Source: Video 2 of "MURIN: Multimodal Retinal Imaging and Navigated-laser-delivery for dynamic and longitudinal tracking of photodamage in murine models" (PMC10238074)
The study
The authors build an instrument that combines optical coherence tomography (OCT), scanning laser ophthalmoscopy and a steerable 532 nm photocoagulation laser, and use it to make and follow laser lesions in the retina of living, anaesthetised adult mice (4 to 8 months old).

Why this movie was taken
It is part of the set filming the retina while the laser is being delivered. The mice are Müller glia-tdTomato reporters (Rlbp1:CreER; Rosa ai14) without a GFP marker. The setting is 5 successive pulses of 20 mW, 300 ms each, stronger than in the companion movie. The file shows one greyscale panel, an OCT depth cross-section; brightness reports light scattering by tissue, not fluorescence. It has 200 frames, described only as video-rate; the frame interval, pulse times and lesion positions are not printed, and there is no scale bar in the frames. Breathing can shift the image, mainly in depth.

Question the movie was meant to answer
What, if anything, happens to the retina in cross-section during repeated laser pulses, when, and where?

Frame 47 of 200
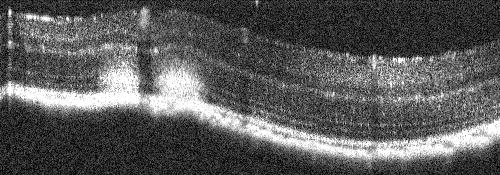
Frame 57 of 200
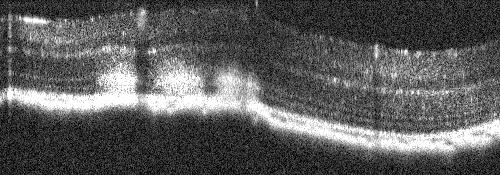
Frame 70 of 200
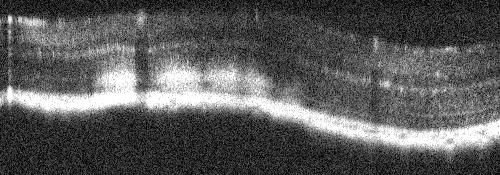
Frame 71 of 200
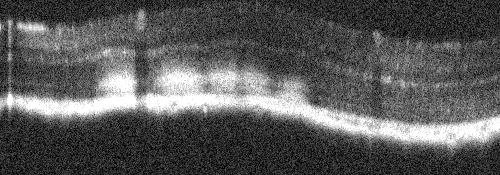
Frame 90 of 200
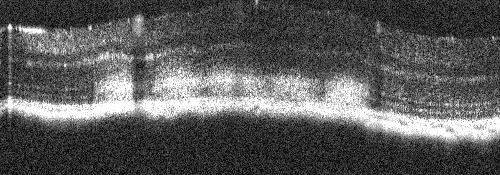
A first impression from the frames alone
The retina between two vessel landmarks widens sideways by roughly 5–6% and stays widened. Seen: read from the contact sheets, the distance between the two vessels is nearly constant through about frame 40, including during the first burn, which lies outside the interval. It grows by about frames 46–63 as burns two and three form, then stays near the larger value to frame 200. The earlier note recorded only a 3% step at the third burn. Inference: lasting lateral stretch or swelling of the retina over the arch. This is awkward for simple contraction as the only cause, because shrinkage in the retinal plane should pull landmarks together. One alternative is geometric: tissue raised toward the pupil spans a larger scan angle, so part or all of the widening could be magnification. Slice drift along oblique vessels is another.

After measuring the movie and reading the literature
Vessel spacing widens, mostly from scan geometry
In one movie of strong laser burns, two vessels in a mouse retina appear to move about 6% apart and stay apart, but the retina also bulges toward the scanner, which probably explains more than half of this; whether the remaining roughly 2% is real stretch cannot be decided.

When 20 mW pulses burn a row across this mouse retina, the wall under the burns stops being a bowl and arches toward the pupil. The first reader saw two vessels bracketing burns two to five end up farther apart. That is correct, for this one vessel pair in one eye. Tracked in three depth bands, the spacing is 224.2 px before any burn, 222.9 after burn one, then 228.5, 235.9 and 239.0 after burns two to four, and 237.8 at the end. It widens at three of five burns. Pre-burn scatter is 0.24 px, and a later breath changes it by about 1% only briefly, so it is not breathing or noise.

The suggested meaning, lasting lateral stretch of 5-6%, is not supported. The decisive quantity, the true scan geometry, is not published for this movie, so the correction can be bounded but not fixed. OCT sweeps an angle through the pupil and draws equal angles as equal widths. Tissue rising toward the pupil looks wider without being wider, and here the middle vessel rises about 46 px, the left 35 and the right 22. I recomputed the distance along the tissue for 90 combinations of eye distance, pixel scale and layer. Every combination shrinks the change; more than half of the widening disappears in 86 of 90 just after the last burn and in 72 of 90 at the end. No combination leaves more than 3.7%. A true 6% widening without lift survives the same calculation, so the method can detect one.

Several results speak against geometry as the whole story. The median residual at the end is 2.2%, and 52 of 90 settings leave more than 2%. The half between the middle and right vessels stays lengthened in all 90 settings, by a median of 3.2%, although the middle vessel is faint and slice drift along an oblique vessel is untested. After burn one the left vessel rose 33 px without any raw widening, and the corrected length shortened in all 90 settings, as contraction would do. Contraction is therefore not excluded, and raw widening is no argument against it. A true lengthening of 1-3% remains about 30% likely; its cause is untested.

Video 3 shows a comparable spread around its burned patch, 6.3% and 4.6% against -1.9% and 1.7% opposite, but SLO is an angular scan too. Video 1, without an arch, is only a rough negative.

The paper reports the bowing and attributes it to heating and expansion, without measuring spacing or correcting geometry (Figures 6-9). Display distortion in OCT is established, and lateral expansion after photocoagulation is known ex vivo. The result is mainly a caution against reading strain directly from this movie.

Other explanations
1) True lasting lateral lengthening of about 1-3% after correction (about 35%). For: median residual +2.2% at the end and a positive middle-right residual in 90 of 90 settings. Against: the left-middle half falls to a median +0.8%; whole-interval residual changes sign with assumed distance; the middle vessel is faint and noisily tracked after frame 60 (disagreement among its bands of up to a few px). 2) True stretch or swelling of the full 5-6% (under 5%): 0 of 90 settings leave more than 3.7%. 3) In-plane contraction of the wall, with the bow as its result: not excluded. For: corrected arc shortens in all 90 settings after burn 1 (median -0.9%); left vessel to a right-edge landmark shortens 1-4%. Against: that landmark matches poorly after frame 60 (r 0.6-0.7), and texture tracking does not confirm large flank compression. 4) Slice drift along oblique vessels: about 10% as main cause, a possible contributor to the middle-right residual; one slice cannot test it. 5) Breathing as the sustained cause: rejected, though it contributes to the frame-70 jolt. 6) Tracking error for the outer pair: rejected, three bands agree.

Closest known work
Nearest opened: PMC4894600, dynamic OCT of ex vivo porcine retina during photocoagulation. Same: lateral expansion after a burn, in one class still present at 2 s. Differs: enucleated eyes, single spots, no large arch; their method shows but does not quantify deformation. PMC10238074 (opened): the same movie, bowing only. PMC7331682 (opened): original OCT scans appear flattened by display and need optical correction; same principle, but static human retinal shape. PMC7825350 (abstract only): distortion-corrected OCT shape. PMC3342180 (Müller 2012, thermal expansion by high-speed OCT) could not be opened. Left as new: only the measurement that, in this one movie, raw vessel spacing rises 6% and mostly shrinks on geometric correction.

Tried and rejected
The shadow at x about 402 fades after burn 3 and could not be tracked. The choroidal landmark near x 445 gave apparent 10-14% flank compression, unreliable match, not confirmed by texture tracking, no claim made. Texture tracking itself deviates from directly tracked vessels by 1-4 px. Optical-axis position was varied with no effect, as expected for an arc. My first reading, that correction leaves 0-3% and about constant arc, was too favourable: the wider scan gives -0.9 to +3.7% at the end and a persistent middle-right residual. An SLO check of vessel separation would not discriminate, because SLO is also an angular scan.

